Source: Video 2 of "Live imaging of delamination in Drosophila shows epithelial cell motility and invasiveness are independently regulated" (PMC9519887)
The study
The authors film border cells, which derive from the follicle-cell layer surrounding the germline cells (oocyte and nurse cells) of the egg chamber. They compare wild type with several mutants during the period when wild-type border cells leave that layer, staged by oocyte length (50-70 µm).

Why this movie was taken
It is the JAK/STAT-inhibited condition. slbo-gal4 drives a dominant-negative Dome receptor lacking its cytoplasmic domain, together with 10×GFP as cell marker, in follicle cells where border cells arise. Egg chambers were dissected and cultured with the dye FM4-64. Top panel: GFP in green, with magenta probably FM4-64 (colour not stated). Bottom panel: apparently the GFP channel alone, in grey. Nuclei appear as GFP-free areas. Anterior should be left, as in the paper's figures. Confocal, 63× objective, one time point every 2 min; the printed clock runs from 0 to 60 min. No scale bar; whether frames are single slices or projections is not stated.

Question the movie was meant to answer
Under JAK/STAT inhibition, what shape and arrangement do the GFP-marked cells have, and how do their shape and position behave over the hour?

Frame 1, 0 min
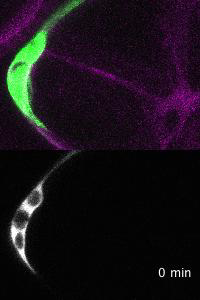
At the front of the egg chamber, a one-cell-thick follicular epithelium encloses the large nurse cells. In wild type, a pair of anterior polar cells secretes Unpaired, which activates the receptor Dome and, through JAK and STAT, turns neighbouring follicle cells into slbo-expressing border cells. These normally bulge inward, cluster around the polar cells, leave the epithelium and crawl between nurse cells toward the oocyte. Here the truncated Dome can bind ligand but not signal, so the film asks whether cells that have reached slbo-gal4 expression can still change shape and detach when signalling is inhibited.

At the start, the marked cells are still part of the epithelium, lying in single file along the anterior curve as a thin crescent rather than a rounded cluster. Three GFP-poor spaces sit side by side along the layer. The two outer ones look like nuclei of marked cells; the middle one is already darker, so it could be a third nucleus or an unmarked cell, and at least two marked cells are certain. Both ends taper into the flat epithelium, with weaker GFP continuing along one side. An FM4-64-stained boundary between nurse cells, a likely migration route, meets the inner face of the crescent near one end, yet no cell reaches into it. This flatness fits failed inward bulging, but one time point cannot separate a block from a delay.

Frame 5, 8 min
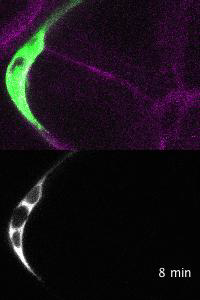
The marked cells stay in the epithelium over these eight minutes and, if anything, flatten further. The crescent is slightly thinner, the small inward swelling of the end cell nearest the nurse-cell boundary is less rounded, and the opposite tip reaches a little farther along the follicular layer. No cell sends a protrusion into that boundary. Wild-type cells preparing to leave would be expected to round up and bulge inward, so this weakly favours failed shape change, perhaps because cells without adequate STAT output remain stretched and anchored within the layer. A small focal shift could contribute to the thinning, and the weakly marked follicle cell beside the end cell already loses about a third of its GFP.

The middle GFP-poor space lengthens along the layer and darkens, mostly within the first six minutes, to about half the brightness of the two flanking nuclei. It may be a large nucleus coming into focus, but its position at the anterior tip and its darkness also suit an unmarked polar cell; slbo-Gal4 is used to mark the outer border cells of the cluster (PMC8129793).

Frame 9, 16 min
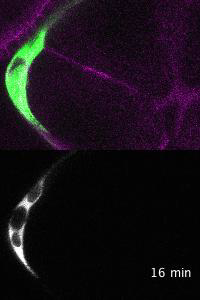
The marked cells hold their place in the follicular epithelium. Still in single file, they neither round up, gather around a centre nor extend along the nurse-cell boundary that meets their inner face. After 16 minutes this looks more like a stable arrangement than slow inward bulging, as expected if inadequate STAT output leaves cells able to express slbo-gal4 but not to change shape. A delay remains possible.

The end cell by the nurse-cell boundary becomes slightly slimmer and its GFP weaker, while the opposite tip no longer reaches as far in GFP. Bleaching or focal drift could explain both, so the tip extension I noted earlier was not sustained and is not evidence of spreading.

The middle space persists, spanning nearly the full layer thickness with only a thin GFP rim, and remains darker than the flanking nuclei, which contain some GFP. That modestly favours an unlabelled polar cell wrapped by marked neighbours, although a large nucleus is not excluded.

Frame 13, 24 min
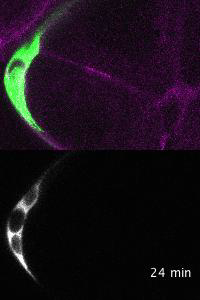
The marked cells remain anchored in the follicular epithelium and, at 24 minutes, show no start of delamination. They stay in single file, with no rounding, inward bulge or protrusion between the nurse cells. The whole crescent shifts slightly outward, including the end cell by the nurse-cell boundary. That is opposite to the direction of border-cell exit. The deeper junction between nurse cells does not move outward with it, so simple sliding of the whole chamber is not enough; a slight tilt or settling in culture, or pressure from the nurse cells, could add to it.

The clearest change is in the cell farthest from that boundary: its nucleus, compact at 16 minutes, gradually lengthens along the layer. A nucleus usually follows its cell's shape, but the layer around it keeps its thickness, so real stretching of the cell is only one possibility and a shifting focal plane could equally lengthen the profile. The middle space stays dark and ringed by GFP, which does not settle whether it is a polar cell or a nucleus.

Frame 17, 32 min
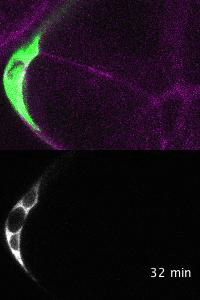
The marked cells remain in the follicular epithelium past the halfway point, with no sign of delamination. They are still in single file, and the end cell keeps an angular corner against the nurse-cell boundary without pushing into it. Even where a route between nurse cells meets their surface, these cells neither round up nor send out a protrusion. That fits a failure to acquire border-cell shape and motility when STAT output is low, although late exit remains possible.

The nucleus farthest from that boundary is compact again, so the lengthening at 24 minutes was not progressive cell stretching. Its border with the middle space blurs around 28 to 30 minutes and sharpens by 32, suggesting that tilt or focal drift altered the profiles. GFP in the same cell's long tip weakens over these minutes as well. The middle space now has a broad, smooth oval outline and stays much darker than the flanking nuclei. The merged view shows some GFP over part of it, but equally dark parts of the space have very different merged brightness, so that view probably includes neighbouring cells at other depths. An unmarked polar cell therefore remains the more likely reading, with a large nucleus still possible.

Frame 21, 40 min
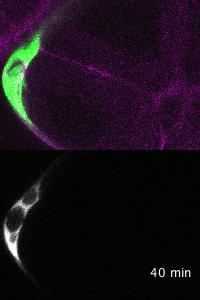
The marked cells still hold their places in the follicular epithelium at 40 minutes, in single file against the nurse cells. The end cell keeps its angular corner where the nurse-cell boundary meets it, and nothing extends along that boundary. The persistence of this shape strengthens the case that, with JAK/STAT inhibited, these cells lack the drive to bulge inward, rather than being held up only at the moment of exit.

The cell farthest from the boundary changes most. Its nuclear profile shrinks stepwise and its edge grows hazier, bright cytoplasm occupies more of the cell beside it, and its long tapering tip loses about half its GFP, leaving a faint thread along the layer where there had been a bright process. The likeliest reading is that the optical plane now grazes the nucleus and cuts less of the thin process, since the cell neither rounds nor fragments as a dying cell might. Real withdrawal of cytoplasm from the tip toward the cell body, or nuclear movement, is possible; the thread that remains argues against full retraction. The middle space keeps its size and darkness, so its identity stays open.

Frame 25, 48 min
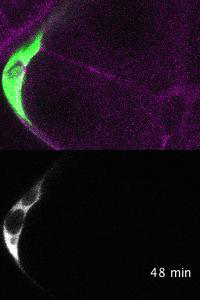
The marked cells remain integrated in the follicular epithelium at 48 minutes. The end cell by the nurse-cell boundary changes slightly: its outer end becomes narrower and more drawn out along the layer by 46 to 48 minutes, while its corner still stops where that boundary begins. This goes along the epithelium rather than inward, so it is not an exit protrusion. The cell may be flattening a little, though a small focal shift could produce the same taper.

The nucleus of the cell farthest from the boundary does not keep shrinking. Its profile fades almost completely around 44 minutes and returns small and rounded by 48, which supports an optical plane grazing its edge rather than steady nuclear movement. The middle space stays large, oval and dark, still unidentified.

With no rounding or clustering, the cells keep their epithelial form, consistent with JAK/STAT output being needed for the shape change that precedes detachment.

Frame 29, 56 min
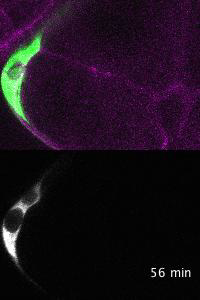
The marked cells remain in the follicular epithelium at 56 minutes, near the end of the hour, still in single file and flat against the nurse cells. The end cell keeps its angular corner at the nurse-cell boundary and sends nothing along it. The narrowing I noted there at 48 minutes has not developed further, so it was not the start of sustained stretching. The crescent sits very slightly farther outward, away from the route of exit, within what drift of the egg chamber could produce.

The nucleus of the cell farthest from the boundary lengthens briefly at 50 minutes, then fades and is lost in the bright cytoplasm by 54 to 56. A second disappearance supports a focal plane grazing its edge, since the cell keeps its tapered form and does not fragment. The middle space stays oval and unidentified. The lasting lack of rounding probably reflects inadequate STAT output for the border-cell shape programme, although exit after this window cannot be excluded.

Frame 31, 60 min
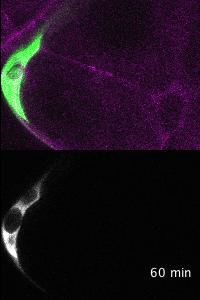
The marked cells end the hour still built into the follicular epithelium, in the same single file and curved flat against the nurse cells. Over the last four minutes none rounds up, bulges inward or enters the nurse-cell boundary, where the end cell's corner still stops.

In the cell farthest from that boundary, a small nuclear profile reappears by 58 minutes and is clearer at 60. This second return from near-complete loss fits a focal plane skimming a nucleus that stays in place, and argues against nuclear loss or cell death. The middle space remains dark and oval, so whether it is a nucleus or a polar cell is unresolved.

The far cell keeps strong GFP, the end cell is dimmer but still clearly outlined, and neither fragments, so general cell collapse is an unlikely reason for their immobility. More probably, inadequate STAT output leaves them epithelial, without the rounding and clustering that precede detachment in wild type. One egg chamber over one hour cannot exclude a later exit.

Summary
Border cells arise from the anterior follicular epithelium. In wild type, Unpaired from the polar cells activates Dome and JAK/STAT in neighbouring follicle cells, which round up, gather around the polar cells and leave between nurse cells. Here truncated Dome should blunt that signal in the slbo-gal4 cells.

At 0 min the marked cells formed a thin, single-file crescent within the epithelium, and they kept this arrangement to 60 min. The end cell's inward swelling flattened slightly by 8 min. Its corner then stayed where a nurse-cell boundary meets the layer, without extending along it. The crescent moved slowly outward through the hour, by roughly half its own thickness and opposite to exit; a junction between deeper nurse cells moved less than half as far in that direction, so whole-chamber drift explains only part, and tilt or nurse-cell pressure may add. The far cell's bright tip faded to a thread between 24 and 40 min, and its nucleus faded and returned twice between about 40 and 60 min. Over the hour GFP rose by about 40% in that cell and fell by about 20% in the end cell, which bleaching alone cannot produce and a tilting optical plane can. A middle GFP-poor space enlarged early, a little more by 32 min, and persisted, unidentified. None of the cells fragmented, so inadequate STAT output, rather than general collapse, probably left these cells epithelial.

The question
The marked cells are flat and elongated along the layer, arranged in single file rather than as a rounded cluster. Over the hour they stay in the epithelium, without rounding, bulging inward or sending a protrusion between nurse cells. The frames at 0, 16, 32, 48 and 60 min all show this. The paper's wild-type movie shows the contrast: a rounded cluster that already points a protrusion between nurse cells and keeps extending it within the first hour. The movie answers the descriptive question clearly for this egg chamber in the imaged plane. It answers the causal question only partly: the control is a different egg chamber, the exact stage is not visible, and a later exit or cells outside the plane cannot be excluded. At least two cells are marked; the exact number is uncertain.

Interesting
First, the middle space is much darker than the flanking nuclei and stays ringed by GFP. The central body of the wild-type cluster and the darkest body in the slbo-mutant cluster of the companion movies are likewise darker than marked nuclei, which favours an unlabelled polar cell held in the row by its neighbours. The merged view's GFP over part of the space probably comes from other depths. A large nucleus is not excluded; Fasciclin III staining with a nuclear dye and a full z-stack would decide.

Second, the end cell meets a nurse-cell boundary all hour but never enters it. In companion movies, JAK/STAT-inhibited cells given E-cadherin or Slbo do send extensions between nurse cells, yet do not leave. So the route is probably usable, and these cells may lack the grip or the slbo programme to enter it, rather than being held back by adhesion at that corner; extension and exit also seem separable. Confidence is moderate. Measuring E-cadherin and Slbo in the marked cells, with a reporter of STAT activity, would test this.

Third, the weakly marked follicle cell beside the end cell loses about half of its GFP by 16 min, while the far marked cell does not dim. Falling driver activity is possible, but stable GFP should not vanish so fast, so focal tilt or bleaching is likelier. Volumetric imaging with a second, constitutive fluorophore could separate these.

